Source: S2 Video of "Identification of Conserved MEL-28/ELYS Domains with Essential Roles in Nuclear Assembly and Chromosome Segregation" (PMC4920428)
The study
The authors dissect the functions of MEL-28, the C. elegans version of ELYS, a nuclear pore protein that also associates with kinetochores in mitosis. They film living worm embryos and oocytes with mutant or truncated MEL-28, and do parallel work in cultured human cells.

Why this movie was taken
It is part of a test of whether MEL-28 has a role in female meiosis. Newly fertilized oocytes were filmed by confocal microscopy inside anaesthetised adult worms. Green is GFP::TBB-2 (β-tubulin, microtubules and spindle); magenta is mCherry::HIS-58 (histone H2B, chromosomes). Nuclei of sperm and somatic cells outside the oocyte can also appear magenta. Top: control, from a heterozygous mel-28/+ mother. Bottom: from a homozygous mel-28(t1684) mother; this allele has an early stop codon and acts as a strong loss of function. The printed clock counts minutes from germinal vesicle breakdown, from 4 to 37 min, about 1 min per frame; the top panel is blank in the last frame. No scale bar is given for the movie.

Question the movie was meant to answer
How do the chromosomes and microtubules behave in the fertilized oocyte over this period, and does this differ between control and mel-28 mutant?

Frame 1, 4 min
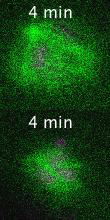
The system is a *C. elegans* oocyte just after germinal vesicle breakdown, assembling its first meiotic spindle. In normal worms this oocyte carries six paired chromosomes (bivalents) and has no centrosomes, so microtubules gather around the chromatin and are later sorted into two poles. Chromosomes then align, and the spindle shortens and turns end-on to the cortex. Two rounds of anaphase follow, each discarding a chromosome set into a polar body, before the remaining set forms the maternal pronucleus. MEL-28 seeds nuclear pores and also associates with kinetochores, so its loss could disturb chromosome segregation, pronuclear rebuilding or both. GFP::TBB-2 and mCherry::HIS-58 let us follow spindle and chromosomes together.

At 4 min both oocytes are early in spindle assembly. In the control, tubulin forms a broad, diffuse cloud with one elongated chromatin group inside it and no distinct poles. In the mutant, tubulin also surrounds the chromatin, which appears as about three separate clumps, so microtubules can gather there without functional MEL-28. The mutant cloud is more compact, but focal plane or slight timing differences could explain that, and noise prevents counting bivalents. A fainter histone spot at the edge of the mutant cloud lies within the oocyte's cytoplasm and is no brighter than the clumps, so it is probably one more bivalent still to be gathered in. No segregation defect can be judged yet.

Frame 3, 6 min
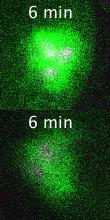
The control oocyte is gathering microtubules around its bivalents. Between 4 and 6 min its GFP::TBB-2 cloud draws in and brightens strongly, and most of the brightening has already happened by 5 min. Tubulin freed to enter the former nuclear region is probably polymerising near chromatin, although a shift in focus could exaggerate such a quick jump. The chromosomes are not yet aligned: four separate histone bodies are visible at 5 min and three, closer together, at 6 min. The single elongated group noted at 4 min was therefore only part of the chromatin. The changing count more likely reflects bivalents overlapping or leaving focus than any segregation.

The mutant oocyte also keeps tubulin around scattered chromatin, with two clumps visible at 6 min toward one side of a looser, dimmer and now elongated cloud. Neither oocyte has clear poles. The weaker mutant signal could mean slower assembly, but reporter level, depth or focus could also explain it.

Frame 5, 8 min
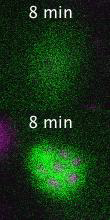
Both oocytes now show a largely complete set of separate bivalents embedded in a microtubule mass, before alignment. In the control at 7 min, five histone bodies lie around the edge of a dense GFP::TBB-2 mass. One is elongated and double, so it is probably two bivalents, matching the expected six. At 8 min its tubulin and histone signals almost vanish together. A spindle would hardly dismantle and lose its chromosomes within a minute, so it has most likely drifted out of focus.

The mutant oocyte keeps its microtubules around the chromatin: tubulin brightens between 7 and 8 min, and about six histone bodies appear, scattered through the mass. Bivalents therefore seem to stay discrete and gather microtubules without functional MEL-28. The dimmer mutant cloud at 6 min now looks more like focus or modest delay than failed assembly, and its two or three "clumps" were only part of the set. Neither oocyte shows clear poles or segregation yet. The large histone-positive body beside the mutant spindle is probably a nucleus outside the oocyte.

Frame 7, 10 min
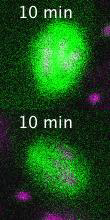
The control oocyte has built an elongated spindle and is bringing its bivalents close to a metaphase I arrangement. GFP::TBB-2 is almost absent at 9 min, then returns at 10 min with the chromosomes still inside, which supports the out-of-focus reading. It now forms a dense oval, about 1.4 times as long as wide, lying roughly parallel to the oocyte margin. The histone bodies sit side by side across its middle, most of them stretched roughly along its long axis, as expected when the two homologues of each bivalent turn toward opposite poles. In other *C. elegans* oocytes this orientation goes with the spindle becoming bipolar (PMC10329006). The gap between the elongated group on one side and the two or three bodies beside it therefore separates neighbouring bivalents, not segregating homologues. The alignment steps at 8–9 min were missed.

The mutant oocyte is making a similar transition. Its microtubule mass becomes more oval, while its scattered bodies resolve as about four at 9 min and a looser, partly merged cluster toward one side at 10 min. This suggests the bivalents are congressing without functional MEL-28, although some may have left focus, which could also explain the weaker tubulin. The mutant has no clear metaphase plate yet.

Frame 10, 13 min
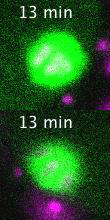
The control oocyte is shortening its spindle and has probably begun to rotate it. The GFP::TBB-2 mass goes from an oval at 10 min to a near-round body at 13 min, with its long dimension about 15% shorter. Its bivalents turn with it: the elongated body on one side, which lay roughly parallel to the oocyte margin at 10–11 min, is tilted by about 40° at 13 min, beside a tighter, wedge-shaped cluster that is tilted too. In other *C. elegans* oocytes the barrel-shaped spindle shortens and rotates to become perpendicular to the cortex before anaphase (PMC7571700). The gap between bar and wedge does not widen steadily, which argues against anaphase. Some tilt out of the focal plane could add to the rounding.

The mutant spindle also rounds up and brightens, mostly from 12 min, so its weak tubulin at 10 min was not a lasting assembly failure. About five discrete chromosome bodies are spread through it at 12 min, so my inference of congression from the merged cluster at 10 min was premature. By 13 min an elongated central pair and two fainter peripheral bodies remain visible, perhaps the start of alignment or simply a different focal plane. It shows no segregation.

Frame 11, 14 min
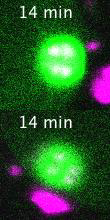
The control oocyte appears to have turned its shortened spindle end-on to the cortex. The two chromosome groups, tilted at 13 min, now form two roughly parallel rows running from interior to margin, each with about two bodies. GFP::TBB-2 surrounds both rows in a compact, near-circular mass and is not concentrated between them, as it typically is when *C. elegans* meiotic chromosomes separate. The gap between the rows therefore probably still lies between neighbouring bivalents, with each row holding bivalents stretched along the new spindle axis. If so, homologues should part along the rows, not across the gap. Neighbouring nuclei also shift, so a change in focus or viewing angle contributes, and a spindle seen partly end-on remains possible.

The mutant spindle also becomes slightly smaller, with about four bodies, two of them close together on one side. Compaction therefore proceeds without functional MEL-28. Its chromosomes look less ordered than the control's, but viewing angle could explain that, so I would not yet call it misalignment.

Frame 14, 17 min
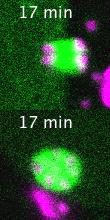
The control oocyte is in anaphase I, separating its homologous chromosomes. At 15 min its histone bodies form a two-by-two array, and by 16 min they lie in two sets, one toward the cortex and one toward the interior. The distance between the sets grows by about a third from 15 to 16 min and doubles by 17 min, when they sit at opposite faces of a dense GFP::TBB-2 block. In *C. elegans* meiosis, central spindle microtubules between the chromosomes push them apart (PMC5684144), which fits this arrangement. The outer set now lies at or slightly beyond the oocyte margin, perhaps as polar body extrusion begins. Separation runs along the rows seen at 14 min, at right angles to the gap between them, as expected if the spindle had already turned end-on to the cortex and that gap lay between neighbouring bivalents.

The mutant spindle stays rounded, with no two-set separation. Its scattered bodies shift until about six, with a fainter one inside, are spread mostly around its periphery at 17 min. This suggests delayed or disordered anaphase, but an end-on view could produce the ring and hide separation.

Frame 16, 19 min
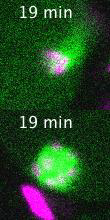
The control oocyte continues anaphase I and pushes its homologue sets further apart. From 17 to 18 min the gap between them widens by roughly a third, while the GFP::TBB-2 block between them lengthens and narrows. This fits sliding or growth of central microtubules, with the outer set still at the oocyte margin. By 19 min the retained set is a V-shaped cluster of about three bodies, joined to a dimmer, oblique band of tubulin reaching toward the cortex. Midzone microtubules are probably starting to disassemble, but neighbouring nuclei also leave view, so tilt or focus changed. The outer set is not clearly visible, so its extrusion cannot be confirmed.

The mutant spindle stays round, with no midzone and no two-set separation, yet it shrinks to its smallest size so far, about a third shorter than at 10 min. It may therefore be passing through the cell-cycle step that shortens the control's spindle, without visibly dividing its chromosomes. About seven bodies are seen, mostly around its rim with one inside. Seven would exceed the expected six bivalents and could mean some homologues have come apart, but noise makes the count unsafe. An end-on view could still hide a separation along the line of sight.

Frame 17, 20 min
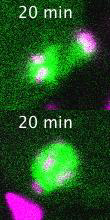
The control oocyte has completed most of its first chromosome division and is probably starting to build its meiosis II spindle. The outer homologue set, not clearly visible at 19 min, reappears as one compact body at the oocyte margin, well separated from the retained set and carrying a similar amount of histone signal, as an even split should. GFP::TBB-2 has split from a single oblique band into a small remnant beside the outer set and a larger mass around two retained bodies, with only dim signal between. This supports midzone disassembly, followed by new microtubule growth around the retained chromatin. The outer set is probably entering the first polar body, but without a membrane marker its closure cannot be seen.

The mutant spindle stops shrinking and begins to lengthen, with no cleared midzone. Two elongated histone groups now lie roughly parallel inside it, and another body sits just outside its rim, between spindle and oocyte margin. That body holds only about a tenth of the histone signal in view, so it is more like a single chromosome than half a set. The groups could be belated, uneven separation, or rotation and focus change; the rim body suggests incomplete chromosome capture or an abortive discard.

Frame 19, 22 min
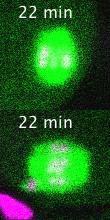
The control oocyte has assembled its meiosis II spindle and aligned the retained chromosomes. GFP::TBB-2 builds up around them at 21 min, while the discarded set stays at the margin with a shrinking tubulin remnant. By 22 min the spindle is a dense oval roughly parallel to the cortex, with two bright bodies and one faint one in line across its waist, a metaphase plate seen side-on. The discarded set has probably left the focal plane.

The mutant spindle regrows over the same minutes: its area in view rises by about three quarters from 19 min, giving a broad barrel parallel to the oocyte margin at 22 min. At least three bodies lie in a row across its middle, stretched along the spindle axis. Most chromosomes can therefore congress without functional MEL-28. This could be a late metaphase I. However, shrinkage until 19 min followed by regrowth alongside the control also fits a second spindle built around chromosomes that meiosis I failed to divide. The outlying body reaches the oocyte margin at 21 min with its own tubulin patch, then lies beside the spindle again at 22 min. It still holds only about a tenth of the visible histone, so it could be an uncaptured chromosome or a very incomplete polar body.

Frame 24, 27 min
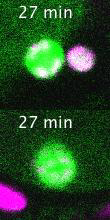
The control oocyte is moving from metaphase II into what looks like early anaphase II, when sister chromatids separate. Its spindle stays long, with chromosomes aligned, until 24 min, then shortens by more than a third into a compact sphere by 27 min, much as before anaphase I. Five or six bodies form a ring at 26 min, like the end-on view of six univalents known from other work (PMC11222656). By 27 min the chromatin lies along the interior- and cortex-facing edges, with GFP::TBB-2 between, so the spindle has probably turned end-on to the cortex again. The round histone-positive body now beside the spindle, outside the oocyte margin, is probably the first polar body: it also carries tubulin signal, unlike the neighbouring nuclei.

The mutant spindle follows the same course in the same minutes. Its stretched bodies resolve into side-by-side pairs, about eight or nine bodies at 24–25 min. The spindle then shrinks by about a third and dims, with a ring of about eight at 26 min and two loose, barely separated bands at 27 min. These could be homologues parting in a late anaphase I. The synchrony fits a second division of an undivided set at least as well: worm oocytes that fail to extrude polar bodies still run two spindle cycles on time, with twelve chromatid pairs at meiosis II (PMC1635065). The outlying body is not seen after 22 min.

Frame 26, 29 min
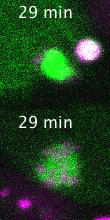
The control oocyte is carrying out anaphase II, confirming the early separation suspected at 27 min. At 28 min its sister chromatids form two caps on opposite faces of the spindle. By 29 min only faint chromatin remains visible, just beyond a smaller, dense GFP::TBB-2 block on its interior side and near its tapered cortical end. This arrangement of microtubules between the sets argues against an end-on ring and resembles anaphase I, so the same midzone pushing probably operates. The fading histone signal most likely reflects chromatin leaving focus. The first polar body stays compact outside the oocyte.

The mutant oocyte now appears to be separating chromosomes too, but less cleanly. Its chromatin changes from streaks within the spindle at 28 min to roughly eight or nine small bodies at 29 min: a cluster toward the interior and a scattered group toward the cortex, with some still between. That count is no higher than at 24–26 min, so it does not by itself show a new round of partners coming apart; the wider spread toward and away from the cortex does suggest movement. Its weak, loose tubulin may mean a poorly organised midzone, or simply poorer focus.

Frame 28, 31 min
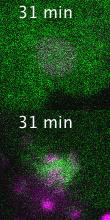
The control oocyte is leaving anaphase II, and its retained chromatin may be starting to rebuild as the maternal pronucleus. Its dense GFP::TBB-2 block is gone by 30 min, leaving a small remnant beside an arc of chromatin; by 31 min only a faint, diffuse round histone area remains, wider than the spindle was. Spindle disassembly and chromatin decondensation would explain this. However, the first polar body vanishes and the oocyte margin shifts at the same time, so the plane clearly changed, and blurred, out-of-focus chromosomes could look similar.

The mutant oocyte keeps its chromosomes condensed on a spindle. At 30 min about eight or nine bodies form loose interior and cortical groups, with tubulin and stragglers between. By 31 min the tubulin dims and shrinks, but the groups have not moved further apart, unlike in the control's anaphases. A faint histone body lies in the cytoplasm away from the spindle, possibly a stray chromosome. Separation looks weak and uneven, although focus may hide some bodies.

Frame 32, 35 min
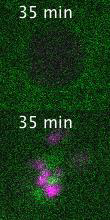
The control oocyte has rebuilt a nucleus around its decondensed chromatin, so the faint round histone area at 31 min was probably a young pronucleus rather than blurred chromosomes. From 32 min it holds less GFP::TBB-2 than the surrounding cytoplasm, and the difference deepens through 34 min, as expected once an envelope with working pores controls what enters. By 34–35 min it is about 20% wider than at 32 min and about 40% wider than the round area at 31 min, and its even histone signal fades as chromatin spreads through a larger volume. Nuclear import and membrane addition probably drive this growth. It is likely the maternal pronucleus, although the focus shift leaves a paternal one possible.

The mutant oocyte forms no visible round, tubulin-excluding nucleus. Its histone bodies remain scattered and compact through 33 min; at 34 min the spindle is reduced to weak tubulin patches, and by 35 min bright, irregular chromatin clumps lie among tubulin fragments, still within the oocyte's cytoplasm. Spindle breakdown without orderly segregation or nuclear rebuilding would fit loss of MEL-28. Changing focus could hide a nucleus elsewhere.

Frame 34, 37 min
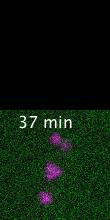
The mutant oocyte appears to be finishing its spindle breakdown with its chromatin still in separate, condensed masses. GFP::TBB-2 falls from several fragments at 35 min to one small patch at 36 min, then to an even cytoplasmic level at 37 min. The clumps appear at 36 min as two elongated groups joined by a thin histone strand, possibly a chromatin bridge from incomplete separation, with a further elongated group apart from them. By 37 min three masses remain, one two-lobed, one triangular and one small and round, with no strand visible.

All of these masses are surrounded by the same even tubulin signal as the rest of the cytoplasm, whereas the nuclei outside the oocyte earlier lay in much darker surroundings. They are therefore probably inside the fertilized oocyte: scattered maternal chromatin, perhaps with the sperm's chromatin among it. None has a wide, tubulin-excluding area around it like the control's by 32 min, before its recording ended at 35 min. Poor segregation followed by failed or delayed pronuclear rebuilding would fit loss of MEL-28, which seeds nuclear pores. The rapid rearrangement suggests that the oocyte or focal plane moved, so masses cannot be matched from one minute to the next.

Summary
The oocyte uses microtubules gathered around chromatin, without centrosomes, to divide its chromosomes twice, discard two sets and rebuild the remaining set as a pronucleus.

In the control, tubulin surrounds separate bivalents at 4–8 min and forms an oval spindle parallel to the oocyte margin at 10 min. It shortens and turns end-on to the cortex by about 14 min. Homologues part at 15–20 min with dense microtubules between them. The retained set builds a second spindle by 22 min, which shortens and turns again. The chromatids begin separating around 27 min and lie beyond a dense microtubule block at 29 min, with a probable first polar body outside. From 32 to 35 min, a tubulin-excluding nucleus appears and grows.

The mutant also gathers microtubules and goes through two rounds of spindle shortening in step with the control, the first by 19 min and the second by 27–28 min. Its chromosomes stay in one spindle at 19 min, and the spindle regrows around them by 22 min, when they line up. They then form loose groups with stragglers at 28–31 min. The spindle disappears at 34–37 min, leaving condensed chromatin masses in the cytoplasm.

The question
The movie answers the question partly. The control completes an orderly anaphase I (15–20 min), metaphase II (22 min), anaphase II (27–29 min) and nuclear rebuilding (32–35 min). The mutant assembles a spindle, largely aligns its chromosomes and follows a near-normal timetable of spindle shortening and regrowth, but shows no clean two-set separation and no confirmed polar body. Compare 18 and 29 min: the control has microtubules between its sets, while the mutant's chromosomes remain scattered. At 24–26 min the mutant spindle still holds eight or nine visible bodies, more than the six of a normal second spindle. This supports a role for MEL-28 in meiotic segregation. The late masses, which lie in the oocyte's cytoplasm without a tubulin-excluding area, suggest a role in pronuclear rebuilding too, though less firmly. One oocyte per genotype, changing focus and an unknown viewing angle prevent a firm conclusion.

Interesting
1. The mutant never shows the dense, chromosome-free microtubule block seen in both control anaphases. MEL-28 might help organise the central spindle, for instance through the meiotic kinetochore, whose assembly depends on CENP-C and MEL-28 (PMC10156168), or incomplete chromosome release might block it. Confidence is moderate, because an end-on view at 16–19 min could hide a block. Test with three-dimensional imaging of midzone markers such as AIR-2 (Aurora B) and CLS-2 (CLASP), and with MEL-28 lacking its PP1-binding motif.

2. The mutant spindle shortens, regrows and shortens again alongside the control while keeping most of its chromosomes. The meiotic clock may run on without a successful first division, so that the second spindle forms around an undivided set, as when polar bodies fail after loss of the eggshell factor GNA-2 (PMC1635065). A single, late first division cannot be excluded. Confidence is moderate for the two spindle cycles, low to moderate for their interpretation. Film many oocytes in three dimensions with markers for cohesin, membrane and cell-cycle state, and count chromosomes in the second spindle.

3. Mutant tubulin disperses while chromatin stays condensed in several masses, with a thin strand at 36 min. Meiotic exit may proceed despite bridged chromatin and failed nuclear rebuilding. Confidence is low to moderate. Track maternal chromatin in three dimensions, using unlabelled sperm and markers for lamin, nucleoporins and nuclear import.

